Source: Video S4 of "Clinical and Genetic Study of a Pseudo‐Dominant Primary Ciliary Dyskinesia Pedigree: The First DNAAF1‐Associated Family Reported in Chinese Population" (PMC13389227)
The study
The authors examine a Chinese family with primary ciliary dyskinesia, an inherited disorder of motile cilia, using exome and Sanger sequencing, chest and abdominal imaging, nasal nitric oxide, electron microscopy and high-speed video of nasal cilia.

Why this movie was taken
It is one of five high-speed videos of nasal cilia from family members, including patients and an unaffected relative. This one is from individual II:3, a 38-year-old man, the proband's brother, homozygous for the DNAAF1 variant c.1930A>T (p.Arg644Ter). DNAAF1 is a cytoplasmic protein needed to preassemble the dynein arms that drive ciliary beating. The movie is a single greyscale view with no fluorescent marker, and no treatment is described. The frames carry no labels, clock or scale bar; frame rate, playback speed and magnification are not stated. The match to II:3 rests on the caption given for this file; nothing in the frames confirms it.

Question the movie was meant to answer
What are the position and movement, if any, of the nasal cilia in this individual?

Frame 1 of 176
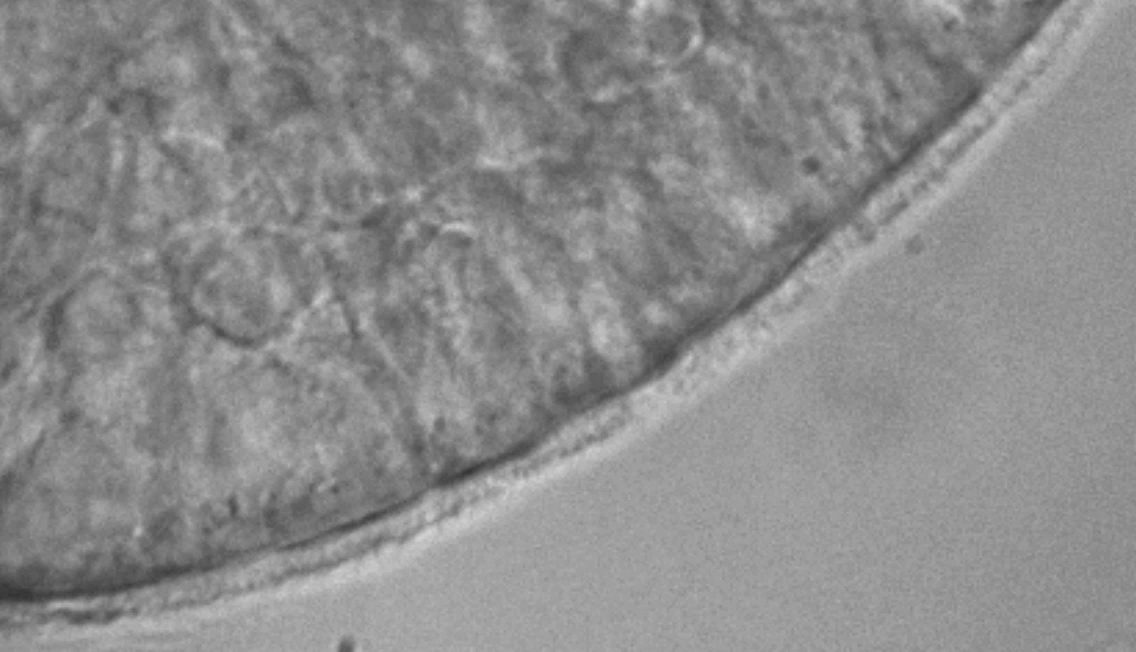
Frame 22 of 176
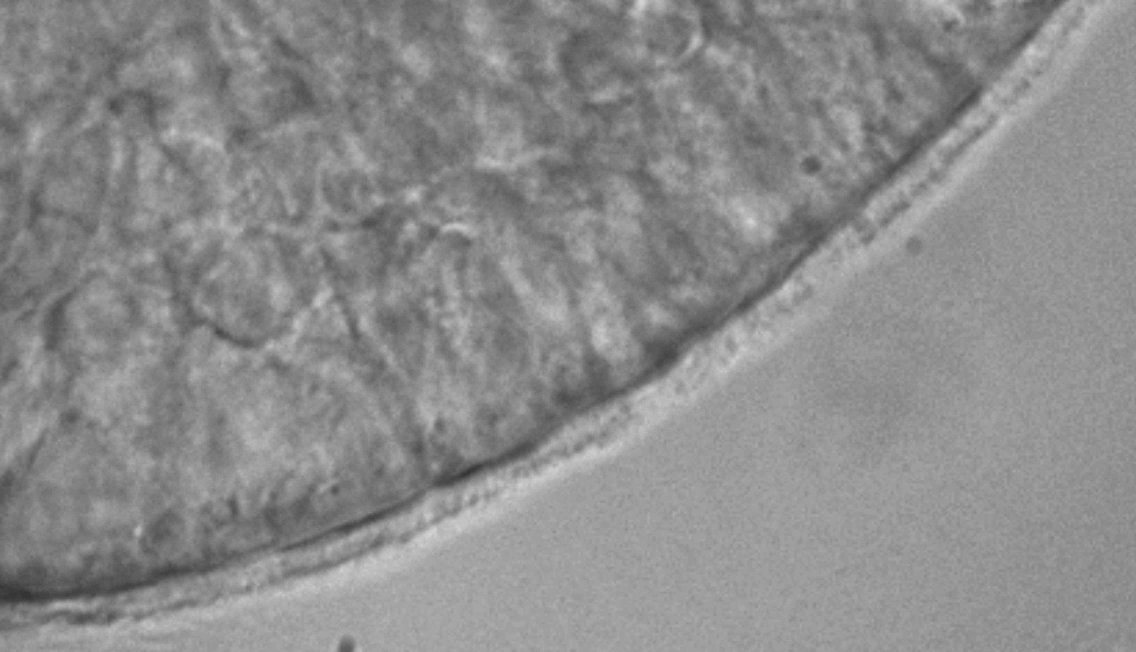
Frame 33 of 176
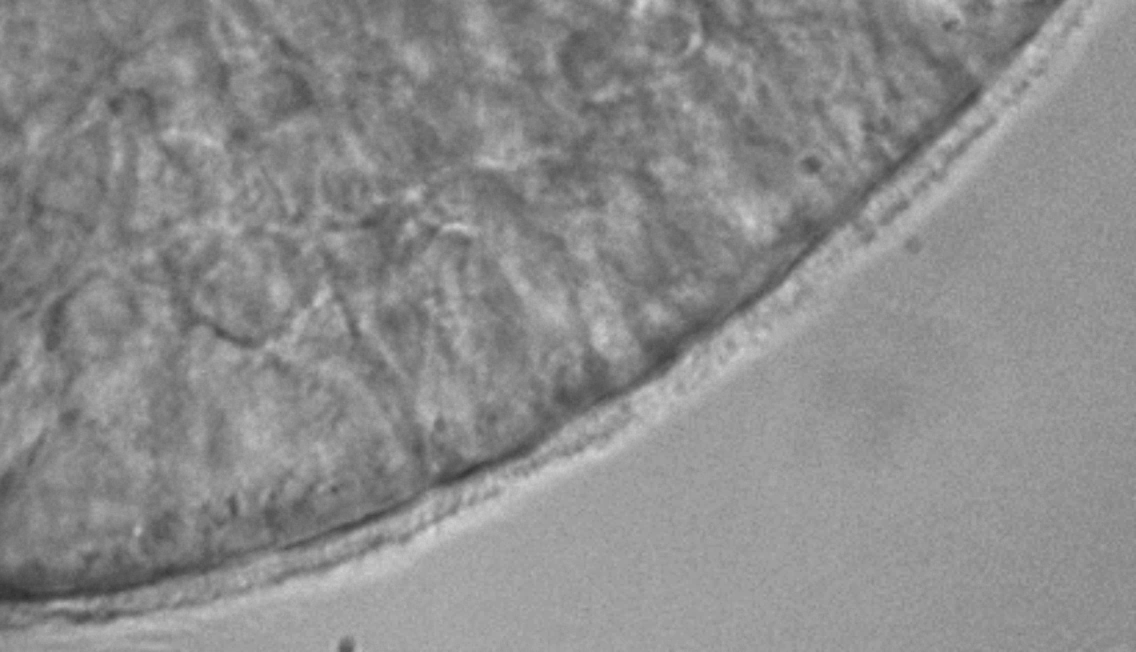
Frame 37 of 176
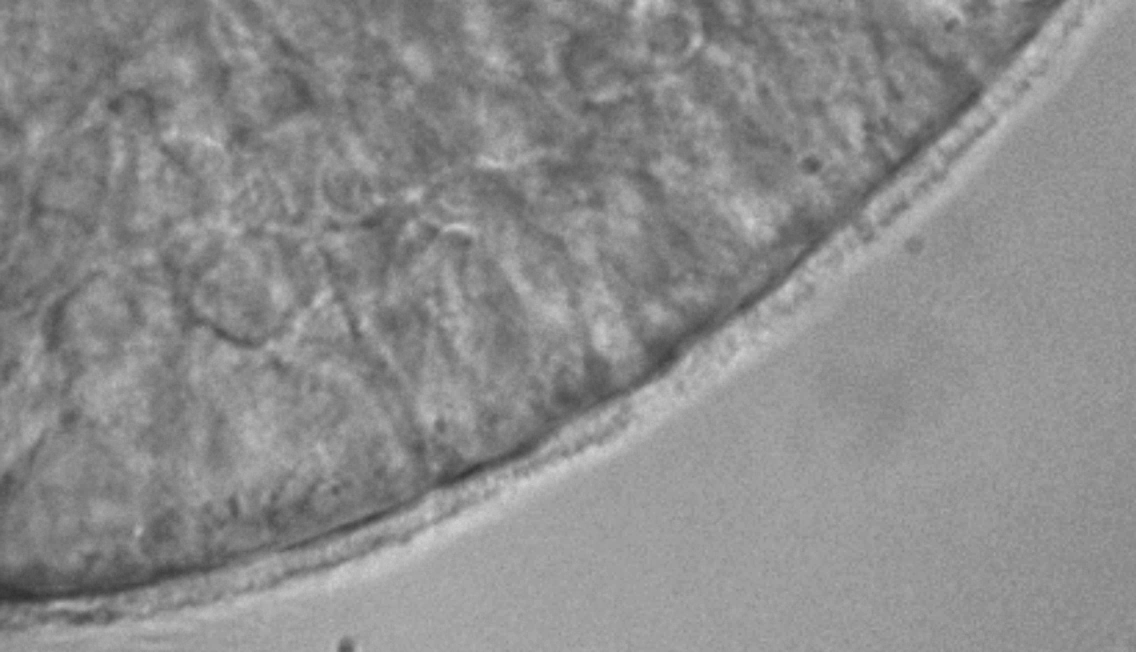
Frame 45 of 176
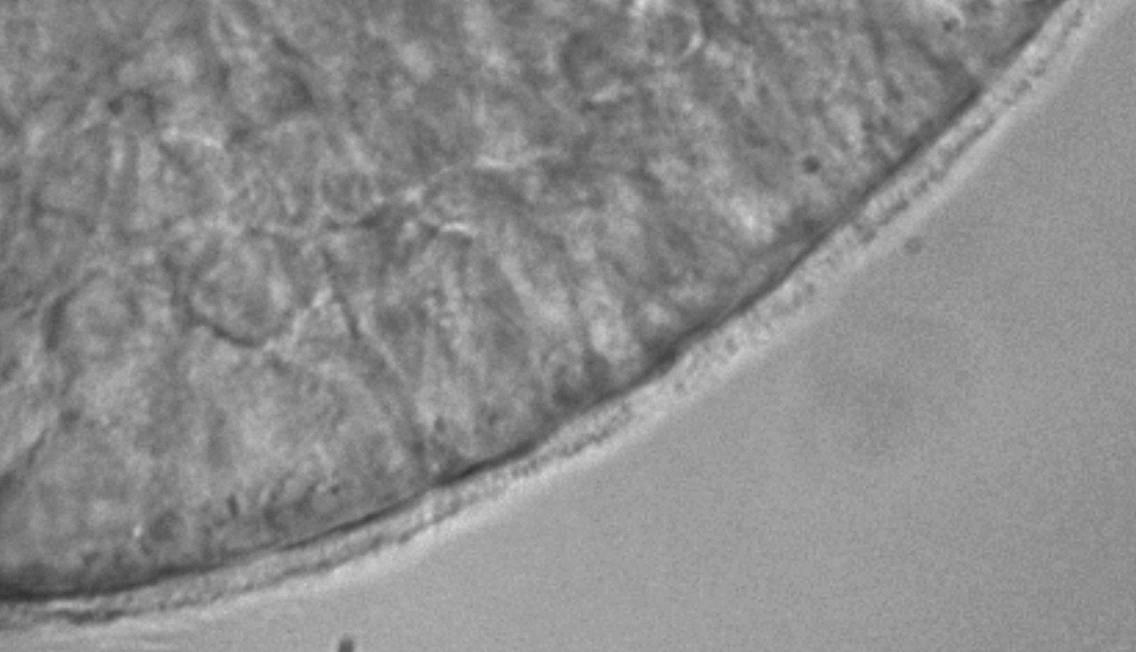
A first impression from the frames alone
Cilia keep a rhythmic residual beat despite a homozygous DNAAF1 nonsense genotype. Seen: grains in two patches sway and return throughout the movie (about 13 cycles beside the clump, about 20 at mid-edge, from the earlier measurements), while the cell bodies and apical border do not share the rhythm. Established: repeated beating needs ATP and working dynein, and DNAAF1 loss usually leaves both dynein arms missing and cilia immotile or nearly so. Inference: a few arms are still assembled, either because a protein stopped at residue 644 of 725 keeps some activity, or because some dynein assembles without DNAAF1. The movie cannot choose between these, and only the caption links it to II:3.

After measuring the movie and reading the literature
Weak, local cilia beating despite a DNAAF1 stop
In the one nasal movie from a man whose two DNAAF1 gene copies both carry a late stop mutation, a few small patches of cilia sway weakly and regularly, which the authors already report as minimal residual movement.

What is not tested comes first. No protein was measured, frame rate is unknown, each person has one filmed field, and part of one son's ciliary edge lay in a strip I had to leave out. My calls ran out before that strip or one doubtful block in the other son could be examined.

The observation itself is real. Along the curved epithelial edge, 43-44 of 5,076 blocks oscillate regularly, all in the ciliary layer. Beside the dark clump the layer sways through 13 even cycles with 54% of its power at one frequency; the best of 300 tissue or background windows reaches 2.8%. Two patches further along make 20 cycles. Mid-edge is weaker: 9% peak power, mixed rates, and bulk sway barely above a bead's scatter. The apical border by the clump carries a trace of the clump rhythm, so the first reader's statement there needs correction. Different rates along one edge, with still tissue and medium, argue against vibration, drift or passive flow.

The sister II:2, with the same genotype, also shows rhythmic patches. III:1 shows none in the area tested. III:2 shows no clear ciliary rhythm, but 15 blocks pass after duplicates are removed, mostly floating particles; one at the outer edge of the cilia is unresolved. Artificial sway is recovered well from 1 px but only in 2-4 blocks at 0.5 px, so very faint motion in the sons could be missed. The unaffected husband beats widely.

The source paper already reports this: II:2 and II:3 'were in a bent position and showed minimal residual movements', the sons immotile. The finding is the paper's own, now measured per frame.

The mechanism is only partly supported. That beating needs working dynein is established; which arms remain is inferred, since electron microscopy reports both lost in all four. A partly working truncated protein is plausible because its transcript is present in nasal cDNA, but the transcript is also present in an immotile son. Assembly without DNAAF1 is an alternative: the algal mutant is only slowed, though other human DNAAF1 families had static cilia. The nearest outside case, truncated ODAD1, has protein proof.

One lead goes beyond the paper's text: two late-stop copies move in 2 of 2 people, one copy in 0 of 2. With these gaps I put it at 0.2. Repeat recordings at known frame rate from several brushings, and an N-terminal DNAAF1 immunoblot, would decide it.

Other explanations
(1) Cause: some dynein assembles without DNAAF1, whatever the allele; about 0.3. For: algal oda7 lacks outer arms but swims slowly (second-hand). Against: two truncating or deletion DNAAF1 families whose text I read had static cilia. The remaining 0.3 of cause is undecided (read-through, modifiers, others).
(2) The sib-versus-son difference is sampling: one field each, part of III:1's edge untested, duplicated frames, weak sensitivity at 0.5 px; about 0.45, compatible with either cause.
(3) Passive sway by flow or vibration: about 0.05. Against: different rates along one edge, still tissue and debris.
(4) Compression or playback artefact: about 0.02. Against: no duplicates, no background rhythm.
(5) Sample or file mix-up, a separate question: about 0.03, untestable from frames.

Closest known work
PMC13389227 (source, opened): same movie and same conclusion. It lacks measurement and a mechanism. Its review states that all 12 earlier DNAAF1 cases with HSVA were immotile; Table 3 lists 12 immotile entries plus one 'Normal' whose column is unclear in the extracted text.
PMC8835943 (passages opened) is the nearest outside paper: C-terminally truncated ODAD1 keeps partial function with some outer arms and patches of beating; different gene, with protein proof, much stronger beating.
PMC5886296 (passages opened): DNAAF1 families with static nasal cilia; same gene, no residual beat.
PMC4978901 (passages opened): Dnaaf1 mouse, motility not measured; describes oda7 algae.
PMC13138933 (word search in text): no match on residual or c.1930.
PMC11020789 (abstract only): DNAAF4/pf23 allele strength in algae.
PMC2790569 (Duquesnoy 2009) is not in the open collection; Loges 2009 not opened.
Left as new: only the per-frame rates and the untested allele-count idea.

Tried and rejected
Drift: rejected, shift SD 0.2 px or less, patch bins not among its leading ones. Vibration: rejected, separate rates. Noise: rejected, 300 windows reach at most 2.8% against 9-54%. Duplicates: none here; sons' movies re-run without them. Sensitivity test by injection: works from 1 px, marginal at 0.5 px. A check failed on a software argument and was redone as a check. Corrected from my first draft: the Table 3 immotile count (12, as the authors say), the strength of the 0.5 px test, and the III:2 edge block. Needed but not run (call budget spent): the lower strip of III:1, the III:2 edge block. Cannot be run from these files: hertz, other fields, protein level, identity of cells.

